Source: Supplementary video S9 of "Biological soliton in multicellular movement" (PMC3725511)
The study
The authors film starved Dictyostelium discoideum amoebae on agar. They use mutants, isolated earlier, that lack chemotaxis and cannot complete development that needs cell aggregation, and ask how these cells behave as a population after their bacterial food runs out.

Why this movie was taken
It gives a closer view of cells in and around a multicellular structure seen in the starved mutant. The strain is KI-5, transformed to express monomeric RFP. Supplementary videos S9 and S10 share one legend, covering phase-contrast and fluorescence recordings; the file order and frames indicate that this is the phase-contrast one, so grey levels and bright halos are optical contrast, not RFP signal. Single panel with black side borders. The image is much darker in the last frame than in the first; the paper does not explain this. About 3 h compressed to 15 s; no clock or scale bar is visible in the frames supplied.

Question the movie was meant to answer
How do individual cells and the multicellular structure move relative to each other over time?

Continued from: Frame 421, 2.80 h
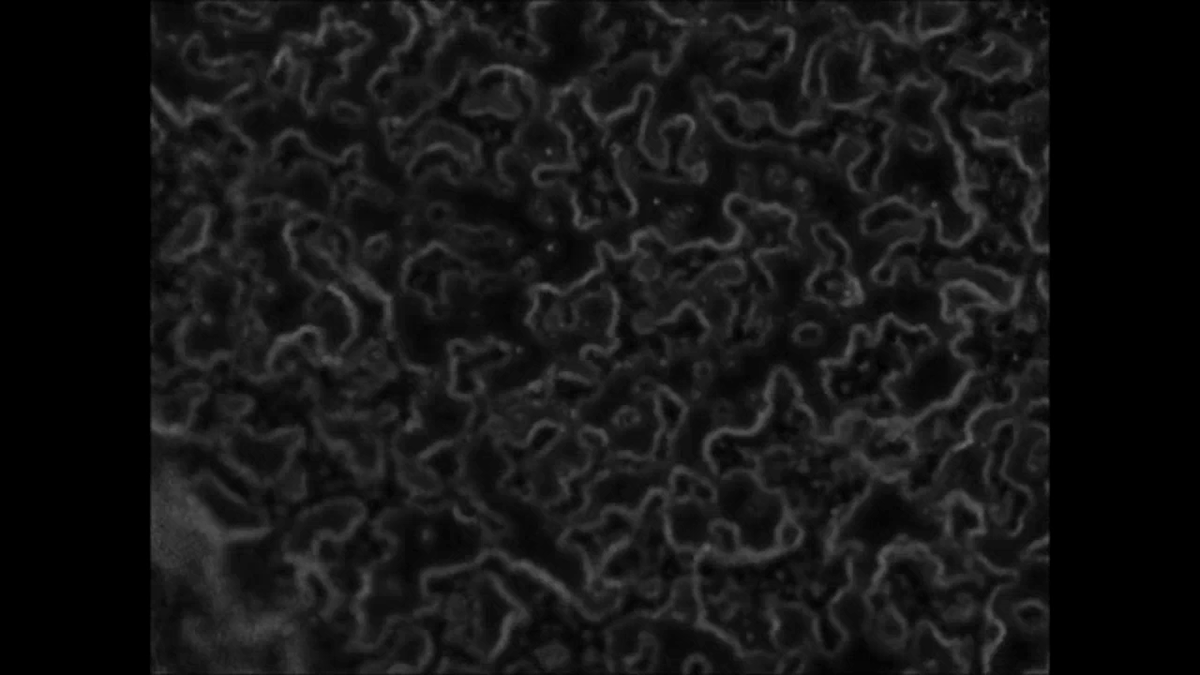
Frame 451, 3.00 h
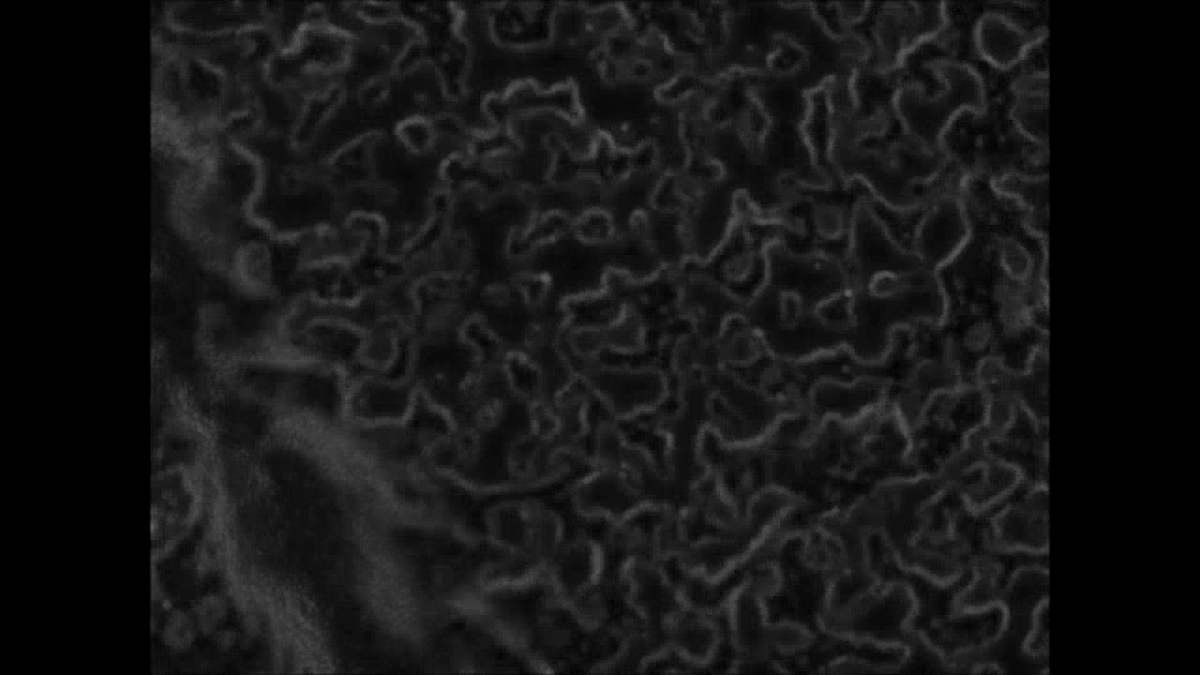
The third dense group is indeed a travelling band, which removes the doubt I left at 2.80 h. Its diffuse pale front moves steadily from the corner into ground held by loose amoebae. It enters from the same side as the second band but on a more oblique course, with a slanting front, so the heading is similar and not fixed. A streaked inner rim becomes a rear margin by 2.97 to 3.00 h, with resolvable amoebae and chains already behind it. The dense zone also extends up along the entry side, so its full length is unknown.

Labelled cells in the matching RFP recording move inward together with this band, while those farther ahead show no common drift. Chains ahead touch the front at several points and their ground is then covered, yet no heap builds up. The cells ahead therefore probably join on contact, while those behind have probably dropped out, as the second band's labelled cells did. Repeated bands that take up cells only where they touch favour contact-maintained crawling over chemotaxis, though what sets the heading is unknown.

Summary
Starved KI-5 amoebae lack chemotaxis, yet some move together as dense bands through a loose population. Outside the bands, crawling cells link into chains and islands that soon break and re-form, with no shared heading. At 0.00 h a thick mass lies on one side. It is already a travelling band: its rear withdraws steadily from the first minutes, its lower part thins as the rear passes by 0.19 h, and it has almost left by 0.47 h. A second band enters from the opposite side at about 0.25 h. It crosses loose cells and bare patches, briefly splits near 1.17 h, nearly splits again by 1.53 h, rejoins at its rear by about 1.59 h and leaves by about 1.91 h. Chains and islands occupy its wake and turn over without starting a band. A third band enters from about 2.73 h on a similar but more oblique heading, with loose cells behind its rear by 3.00 h. Contact between cells probably keeps them aligned: in other work KI cells follow one another tail to front, and a mutant lacking the adhesion protein TgrB1 forms no bands (PMC7213982). This movie does not show the mechanism itself.

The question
Answered, with the matching RFP recording of the same field. The dense structure travels at a little over 1% of the field's width per minute while surrounding cells only rearrange locally. Phase contrast shows loose cells disappearing under the front without piling up, and similar cells occupying the ground behind the rear. RFP-labelled cells inside the second band move together along its heading, so it does not slide over stationary cells, but most advance more slowly than the band, at about nine tenths of its pace. One was followed from wandering ahead into the band near 0.95 h, and another from inside it into the wake by about 1.15 h. The form therefore outlasts its membership: cells join in front, move along for a time and drop out behind. How long a typical cell stays was not measured.

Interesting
First, bands recur on similar headings but unevenly: the first two rears reach a similar place about 1.4 h apart (0.15 and 1.53 h), while the second and third fronts enter about 2.5 h apart. This could mean a shared source without a regular pacemaker. Confidence is moderate for the heading and low for the timing, with three bands. Wide-field filming back to the source would test it.

Second, the second band's lobes keep pace across a thin zone and rejoin, twice (1.17–1.28 h and 1.40–1.59 h). Heading may pass through thin contact, or each lobe may hold it independently. The rejoining is fairly certain, the cause is not. Cutting a band, or blocking adhesion, would separate these.

Third, wake cells still crawl and clump yet start no visible band (1.91–2.70 h), so a band may need a threshold density or prior alignment. Bands also seem to depend on cells ahead: in the study's recording where these were removed, the band fades across the cleared ground but persists at its flank. Confidence is low for the threshold, because one field is small. Plating cells at graded densities, with and without an incoming band, would test it.

